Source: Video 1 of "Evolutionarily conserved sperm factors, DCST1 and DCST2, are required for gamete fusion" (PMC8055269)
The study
The authors make mice lacking Dcst1 and Dcst2, two neighbouring genes expressed in testis, and test what the sperm of these males can do with eggs. In the double mutant, Dcst1 exons 1-3 and Dcst2 exons 1-4, with the promoter region, are replaced by a neomycin-resistance gene.

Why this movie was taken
It accompanies the in vitro fertilization tests. Eggs from superovulated females, apparently still in their zona pellucida (the clear outer coat), were mixed with sperm and filmed 6 h after insemination. It appears to be transmitted light with no fluorescent marker. There is one view with two clips in sequence: the first half shows heterozygous (Dcst1/2+/-) sperm, the control; the second half shows homozygous knockout (Dcst1/2-/-) sperm. The end frames show no clock, scale bar or label; frame interval and magnification are not given, and the exact frame of the switch is not stated.

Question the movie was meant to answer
6 h after insemination, where are the sperm relative to the eggs, are they moving, and how do the eggs look with each sperm genotype?

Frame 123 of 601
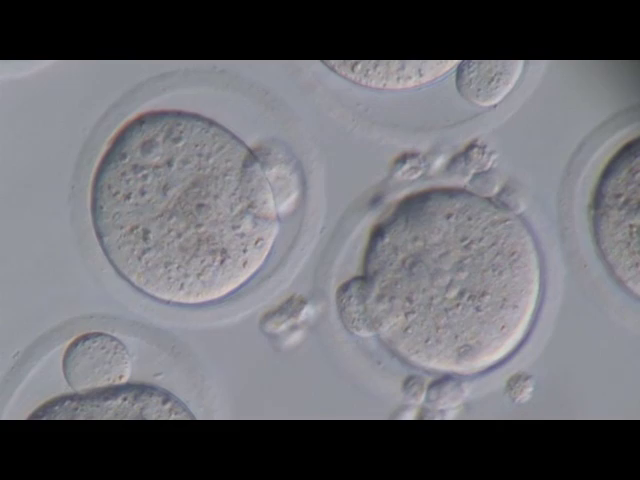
These are mouse eggs 6 h after insemination, each a large granular cell inside its zona pellucida, with a fluid-filled perivitelline space between coat and plasma membrane. From other work, a capacitated, acrosome-reacted sperm crosses the zona, binds the egg membrane (IZUMO1 on sperm, JUNO on egg) and fuses. Fusion triggers calcium oscillations, completion of meiosis II with release of a second polar body, and changes in zona and membrane that limit further sperm entry; pronuclei then form over several hours. The experiment asks where sperm lacking DCST1 and DCST2 stop along this route.

This early frame should belong to the heterozygous control clip. The eggs look intact and evenly granular, with smooth outlines apart from a lumpy stretch beside one polar body, and several carry a rounded polar body in the perivitelline space. Those bodies fit eggs that have resumed meiosis after fertilization, but a first polar body could look similar, so they do not prove it. I cannot resolve definite pronuclei in this optical plane, nor a clear sperm in the perivitelline space. The one candidate, a short rod near the polar body of a partly visible egg, has no visible tail and at roughly a twentieth of an egg diameter looks small for a mouse sperm head. The small grainy cells around the central egg are probably leftover cumulus cells. An absence of sperm crowding would suit eggs that fused with one and shut out others, but one still frame cannot establish that or show motility.

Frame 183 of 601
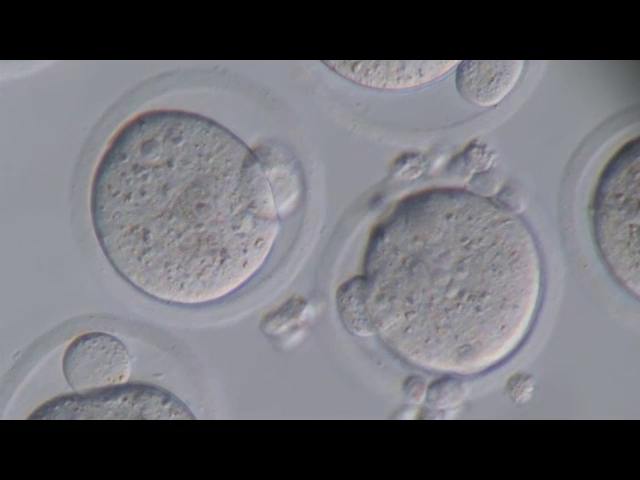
The control eggs hold steady over this interval: their outlines do not move, the polar bodies keep their places in the perivitelline space, and no egg begins to cleave or fragment. That suits 6 h after insemination, since from other work the first mouse cleavage comes many hours later, though the real time elapsed here is unknown.

The egg with the polar body overlapping its edge has, near its centre, a vague darker zone around a small dark spot. This may be a pronucleus with a nucleolus-like body, which would support fertilization. It was there at the start of the clip and has not changed, so no pronucleus is forming now. Its texture is no smoother than the granular cytoplasm around it, which makes it a weak candidate. I see no convincing second one.

I still see no sperm swimming around the eggs or beating in the perivitelline space. Eggs that had fused with one sperm and blocked others could look like this, but sperm could also lie outside the focal plane.

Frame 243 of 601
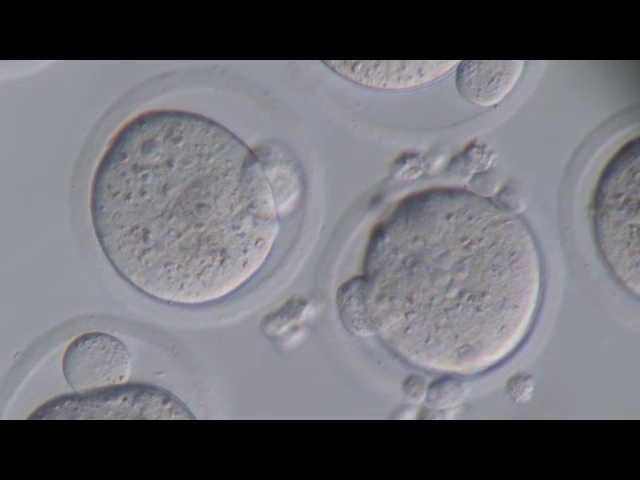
The control eggs did not visibly change: their membranes stay smooth, the polar bodies hold their places, and no egg cleaves or shrinks. The faint rounded zone with its dark spot, in the egg whose polar body overlaps its edge, stays in the same place. That persistence makes a real structure such as a pronucleus somewhat more likely than a passing focus effect, but its border is still too vague to settle it.

The stillness is informative about sperm. In other IVF work, many vigorous sperm bound to the zona can jostle or turn an egg, and a motile sperm trapped in the perivitelline space keeps flicking its tail. Here neither the eggs nor the loose cumulus-like cells shift noticeably, and I see no tail in the perivitelline space in this plane. This fits eggs with no active sperm waiting at their membrane, probably because fusion has already happened, although fusion itself is not seen.

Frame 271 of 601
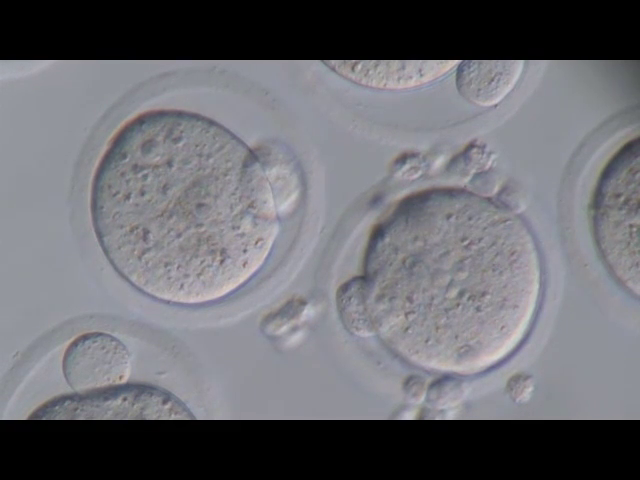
The control eggs did not visibly change. Each keeps its smooth membrane and its polar body in place. The granules and small vacuoles inside the best-focused egg hold the same arrangement, including the faint central zone with its dark spot. At pronuclear stages the cytoplasm usually reorganizes slowly, as microtubules draw the pronuclei together over hours, so the stillness is uninformative if this clip spans only seconds. It neither confirms nor rules out a pronucleus.

The perivitelline space still looks clear in this plane, with no beating tail, and the neighbouring cumulus-like cells are not jostled. Continued quiet strengthens the case that no vigorous sperm is working at these egg surfaces, but it cannot distinguish a block after fusion from sperm that never arrived or lie out of focus. The knockout clip is the comparison that matters: sperm that cross the zona but fail to fuse would be expected to remain visible in this space.

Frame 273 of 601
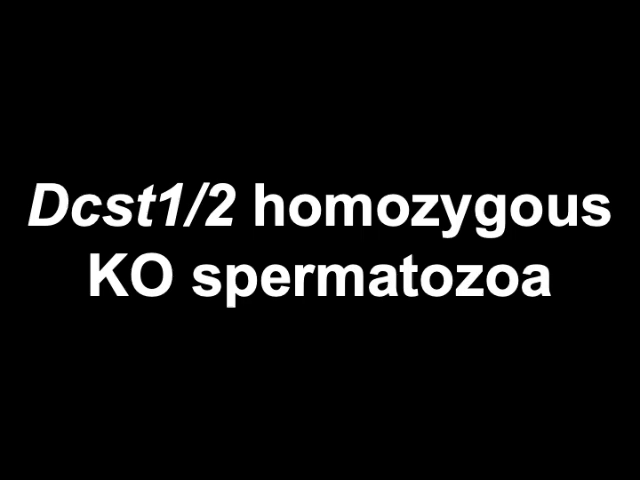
The control recording ends here: a title card introduces sperm from homozygous *Dcst1/2* knockout males, so the eggs described so far do belong to the heterozygous clip. Those eggs stayed intact and quiet to the end, with polar bodies in place and no beating sperm seen beneath the zona. No cells are visible now, and the next eggs are a different sample, so differences will reflect sperm genotype or egg-to-egg variation, not change over time.

From other work, DCST1 and DCST2 are multi-pass membrane proteins related to DC-STAMP, which osteoclasts need to fuse, and their fly and worm relatives act in sperm at fertilization. Where knockout sperm stop will locate the defect. Sperm held outside the zona would suggest poor motility or penetration. Motile sperm gathered in the perivitelline space would mean they crossed the coat but probably failed at membrane binding or fusion, leaving the egg's block to further sperm untriggered.

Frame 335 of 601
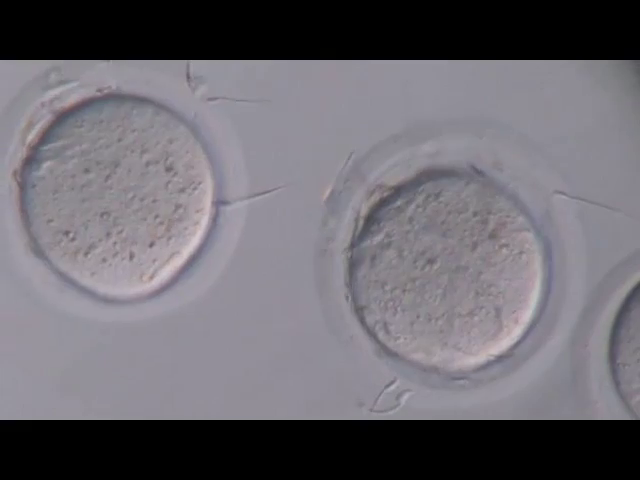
Knockout sperm have reached these eggs, and some appear to have got beneath the zona without entering the egg. Thin filaments and small dark bodies line the perivitelline space of both eggs, densest along one side, where the control eggs looked clear. They are probably accumulated sperm heads and tails, although part of the thicker material could be a degenerating first polar body. Other sperm remain at the zona's outer edge. One tail crosses the coat of the first egg toward the membrane, as if its sperm were partway through, though it could simply lie above or below.

Neither egg shows a clear second polar body or pronucleus in this plane, as expected if no sperm had activated it. From other work, an unfertilized egg mounts no block, so further sperm keep entering the space. The defect therefore probably lies at membrane binding or fusion rather than zona penetration. This single view of the clip cannot show whether the sperm are beating.

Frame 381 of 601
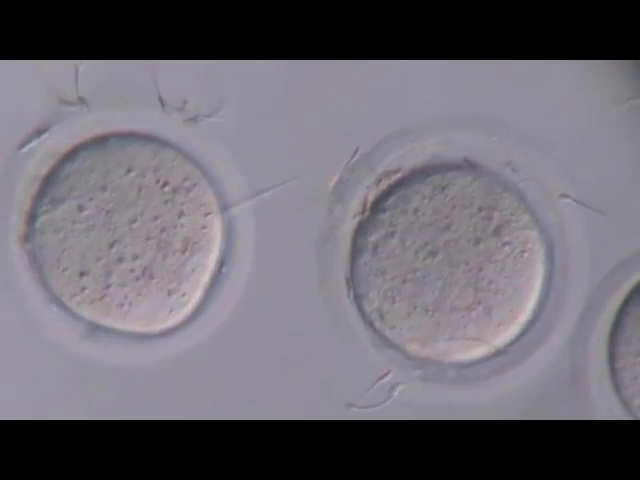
Knockout sperm are alive and beating: tails anchored at the zona bend into new shapes, including the pair beneath the second egg. The first egg turns and drifts with its coat, its granules and attached sperm rotating together in the same direction, while the second egg barely moves. Sperm pushing on the zona probably drive this, since general flow or stage movement should have carried both eggs along. Losing DCST1 and DCST2 has therefore not abolished motility or attachment to the zona.

At least one sperm is probably also moving beneath the second egg's zona. Partway through the interval a dark, head-like body flashes into focus between membrane and coat at the lower margin, draws out a thin filament along the egg surface, and is gone within a few frames. A live sperm passing through focus in the perivitelline space would look like this. A separate thin filament over the egg's lower edge arches and shifts; it may be a tail beneath the zona, though one overlying the coat could look the same. Neither egg shows a clear second polar body or pronucleus.

One correction: as the first egg rolled, much of the material along its side faded and a rod-like sperm became distinct at the zona, so some of what I placed in its perivitelline space may lie in or on the coat.

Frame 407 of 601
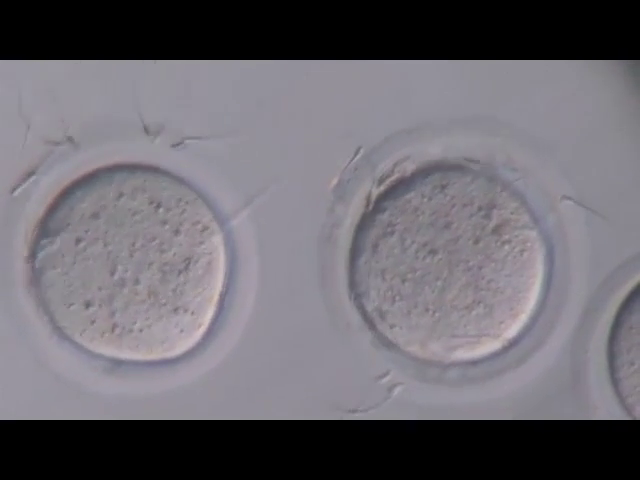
Knockout sperm are probably beating inside the second egg's coat, not just outside it. Dark, elongated bodies and a thin tail-like line appear in the space between membrane and zona at its lower margin, blur, return in a new position and vanish, as expected of live sperm moving through focus beside an egg they have not entered. A short streak at the upper margin also shifts close to the membrane, and the filaments massed nearby change shape between coat and membrane. The thin filament over the lower margin is weaker evidence: it forms a dark hook at one end and then straightens, but could be beating on the zona above or below the egg.

Around the first egg, tails attached at the zona keep sweeping as the egg drifts and turns slightly, carrying its sperm along. Not every sperm is active: the tail projecting from its side stays nearly straight.

Both membranes remain smooth, with no clear second polar body or pronucleus. Movement without apparent entry fits a defect after zona penetration, but these views cannot separate failed binding from failed fusion.

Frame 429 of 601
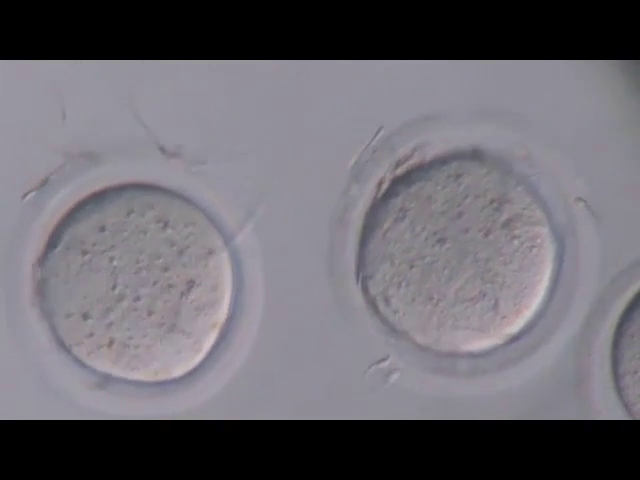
Knockout sperm keep beating and are probably still pushing the eggs about. The first egg drifts on by roughly a fifth of its radius, while the second slips a shorter way in the opposite direction and its coat turns by about 5°, which neither stage movement nor uniform flow would produce. Beneath the second egg, zona-attached tails repeatedly open, loop and refold, while the straight tail on the first egg remains stiff and is carried along.

A short dark rod at the second egg's upper margin lies against the membrane, lifts clear of it into the perivitelline space, and drops back to make a lump on the egg's outline. It is probably a live sperm touching and leaving the membrane without fusing. The sperm-like mass beside it stays between zona and membrane as the egg moves. The filament over the lower margin arches and then fades; whether it lies inside the coat is still unresolved.

The first egg has a granule-poor patch at the margin opposite the stiff tail. It could be cortex over a meiosis II spindle, as in an unactivated egg, but shading or rolling could produce it. Neither egg shows a clear pronucleus or visible sperm entry, so the evidence still favours a block after zona penetration.

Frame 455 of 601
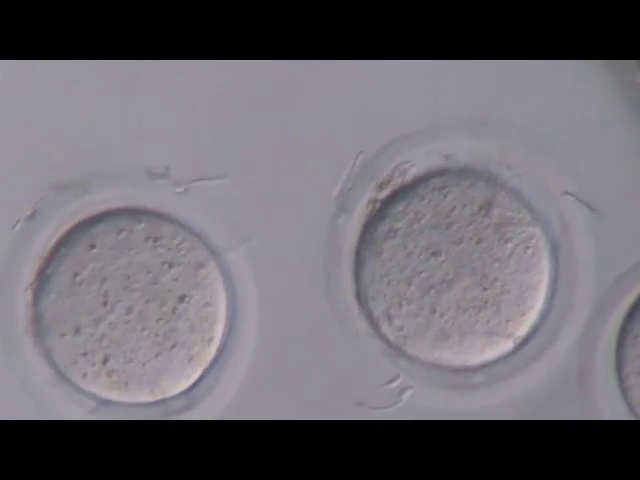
Knockout sperm keep beating while held at the zona. At the top of the first egg, a tail swings upright, sweeps sideways and repeats this about a nearly fixed head, while the sperm below the second egg keep opening and folding their tails. The first egg drifts by about a quarter of its radius and rocks sideways, probably under these pushes. The second egg now drifts about half as far in the same direction, so a local current may contribute, but the third egg shifts only slightly, which argues against stage drift.

Over the second egg's upper margin, a dark rod rises from the membrane and flattens repeatedly beside the massed filaments, between coat and membrane. This is probably a live sperm flexing in the perivitelline space. A thin curved filament also appears briefly between membrane and zona on one side of the first egg, so that egg may hold a sperm there too. The filament over the second egg's lower margin fades for much of the interval and is faintly back at its end.

A dark notch beside the first egg's granule-poor patch comes and goes as the egg rocks, which weakens my suggestion that the patch is spindle cortex. No pronucleus or sperm entry is visible, so motility still persists without apparent fusion.

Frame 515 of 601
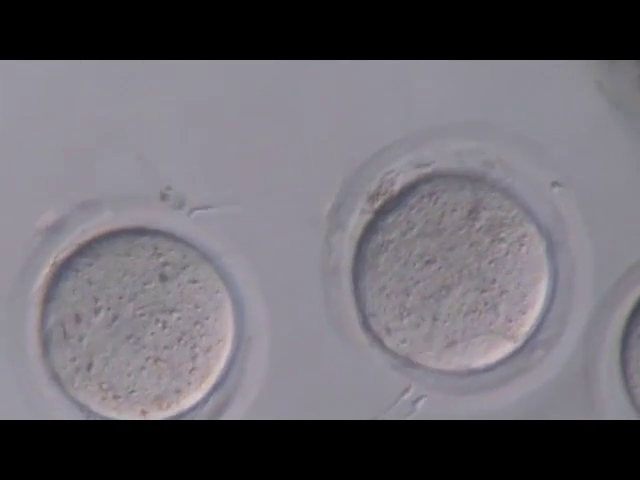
A body that is probably a sperm travels beneath the second egg's zona. Along the lower margin, a slightly out-of-focus elongated body keeps its place between membrane and coat but advances around the egg by about 20° more than the coat itself turns, so it is not simply carried by the egg. At the upper margin the dark rod keeps flexing beside the sperm-like mass, which stays put. A sperm swimming along a membrane it cannot enter would behave this way; a loose fragment pushed along by sperm could look similar.

Knockout sperm also remain attached to the zona and keep beating. At the top of the first egg, a tail repeatedly swings upright and leans aside around a nearly fixed head. Beneath the second egg, the paired tails fold and straighten. The sperm on that egg's upper flank also shows a long tail, a short one, then little more than its head, probably as the tail leaves focus.

The first egg drifts and rocks while the second stays almost in place, which fits local sperm pushes, though a local current could contribute. Its granule pattern changes as it moves, more likely from rolling or focus than from activation. The arched line over the second egg's lower margin may be the earlier filament, or the border of a granule-poor cortical patch, so I trust it less as a tail. I see no pronucleus or sperm entry, which still fits a block after zona penetration.

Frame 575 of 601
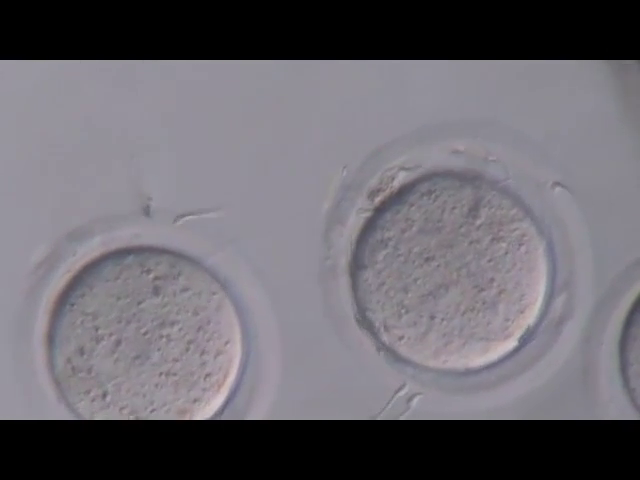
Knockout sperm are probably gathered at the membrane of the second egg, beneath its zona and still outside the cell. The elongated perivitelline body moves on around the egg by about another 30° while the coat hardly turns, so at least one sperm-like body is not firmly held to the membrane. Short, dark, uneven streaks appear along the lower margins, at first on one flank and by the end on the opposite side too, while filaments sharpen above it. These lie between coat and membrane, as expected of perivitelline sperm flexing in and out of focus; ruffling of the egg surface could look similar. The arched line I doubted earlier flattens and fades while the smooth patch beneath it remains, so it is weak evidence for a tail.

Outside, zona-attached sperm keep beating. One tail on the first egg lifts and bends flat again about every seven frames, a regular beat rather than passive drift, and the pair below the second egg hooks and straightens. The first egg rocks and turns by roughly 15°, its internal dark spot and attached sperm turning together.

No pronucleus or entry is visible. Close contact without fusion would place the defect late, although touching is not proof of binding.

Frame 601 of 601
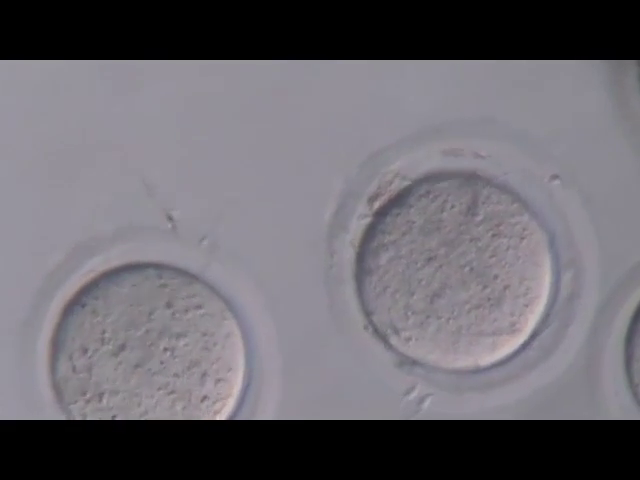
Knockout sperm are still beating as the recording ends, so they have failed to fertilize for some reason other than lost motility. At the top of the first egg, two sperm work from nearly fixed points at the zona: one curls its tail into a hook and straightens it, while its neighbour's tail swings between raised and flat. The sperm on the second egg's upper flank alternately shows a long tail and little more than its head, as a tail beating through focus would.

Sperm also probably remain beneath that egg's zona. On its lower flank a bundle of dark filaments fans out from the membrane into the perivitelline space, changes shape, and fades only in the last frames, while the elongated body that travelled around the egg still lies between coat and membrane. The sperm-like mass persists above them. The thin line beside the smooth patch hardly changes, so it stays weak evidence for a tail.

Neither egg shows a pronucleus or sperm entry. Against the quiet control eggs, the persistent sperm suggest that zona penetration is possible but fusion fails, leaving the block untriggered. This movie cannot separate binding from fusion. In other mouse work, single-knockout sperm bound the egg membrane but did not fuse, while mutant zebrafish sperm failed to bind stably [PMC8989947].

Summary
A mouse sperm must cross the zona, bind the egg membrane and fuse. From other work, fusion activates the egg, which completes meiosis and blocks further sperm. Both clips were filmed 6 h after insemination; real time within them is unknown.

In the control clip (frames 123-271), eggs stayed still, with rounded polar bodies and no clear sperm. One egg held a vague central zone, unchanged throughout, that might be a pronucleus. This suits fertilized eggs with their blocks in place, but fusion itself was not seen.

The title card at frame 273 introduced knockout sperm and different eggs. From frame 335 these sperm sat at the zona, and sperm-like material lay between coat and membrane, especially in the second egg. Tails at the zona beat to frame 601, while the first egg drifted by most of its own diameter and turned, probably partly pushed by sperm. Beneath the second egg's zona, bodies flashed through focus, a rod lifted from and returned to the membrane, and an elongated body travelled part of the way around the egg. No clear second polar body, pronucleus or sperm entry appeared. The knockout sperm therefore probably cross the zona but stall at the egg membrane.

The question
The movie answers most of it. Knockout sperm are at the zona and clearly moving: compare their tails in frames 381, 455 and 601. Others are very probably alive in the perivitelline space: see the body with a trailing filament at frames 355-359, the rod at the upper margin at 411-467, and the body that moved about 55° around the second egg, beyond the turn of its coat, between frames 455 and 601. The line over the lower margin is weaker evidence. Control eggs (frames 123 and 271) show polar bodies and no clear sperm; knockout-inseminated eggs look smooth and intact, without clear second polar bodies or pronuclei. This fits failed fertilization, but one focal plane and few eggs cannot prove it, or separate failed binding from failed fusion. In other work, mouse sperm lacking either protein alone also gathered in this space, bound the egg membrane and failed to fuse [PMC8989947].

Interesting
1. Sperm remain clearly attached to the zona only in the knockout clip. From other work, fertilized eggs release ovastacin, which cleaves ZP2 and ends sperm binding [PMC5293279]; the coats here may be unmodified. Moderately confident, since washing or sperm number could differ. Test ZP2 cleavage and cortical granule release, and add fresh wild-type sperm to both groups.

2. One perivitelline body travels around the second egg while a cluster on another flank stays put. Some sperm may be held at the membrane while others touch it without lasting attachment; the cluster could also include a degenerating first polar body. Low to moderate confidence. Image DNA and sperm tails in three dimensions, measure how long each sperm stays attached, and map clusters relative to the spindle and egg JUNO.

3. A smooth, granule-poor patch persists at the second egg's lower margin. It could be cortex over an arrested meiosis II spindle, meaning the egg was never activated; shading or focus could mimic it. Low confidence, as a similar patch on the first egg proved unreliable. Stain tubulin, actin and DNA, then activate such eggs with strontium to test whether they remain competent.

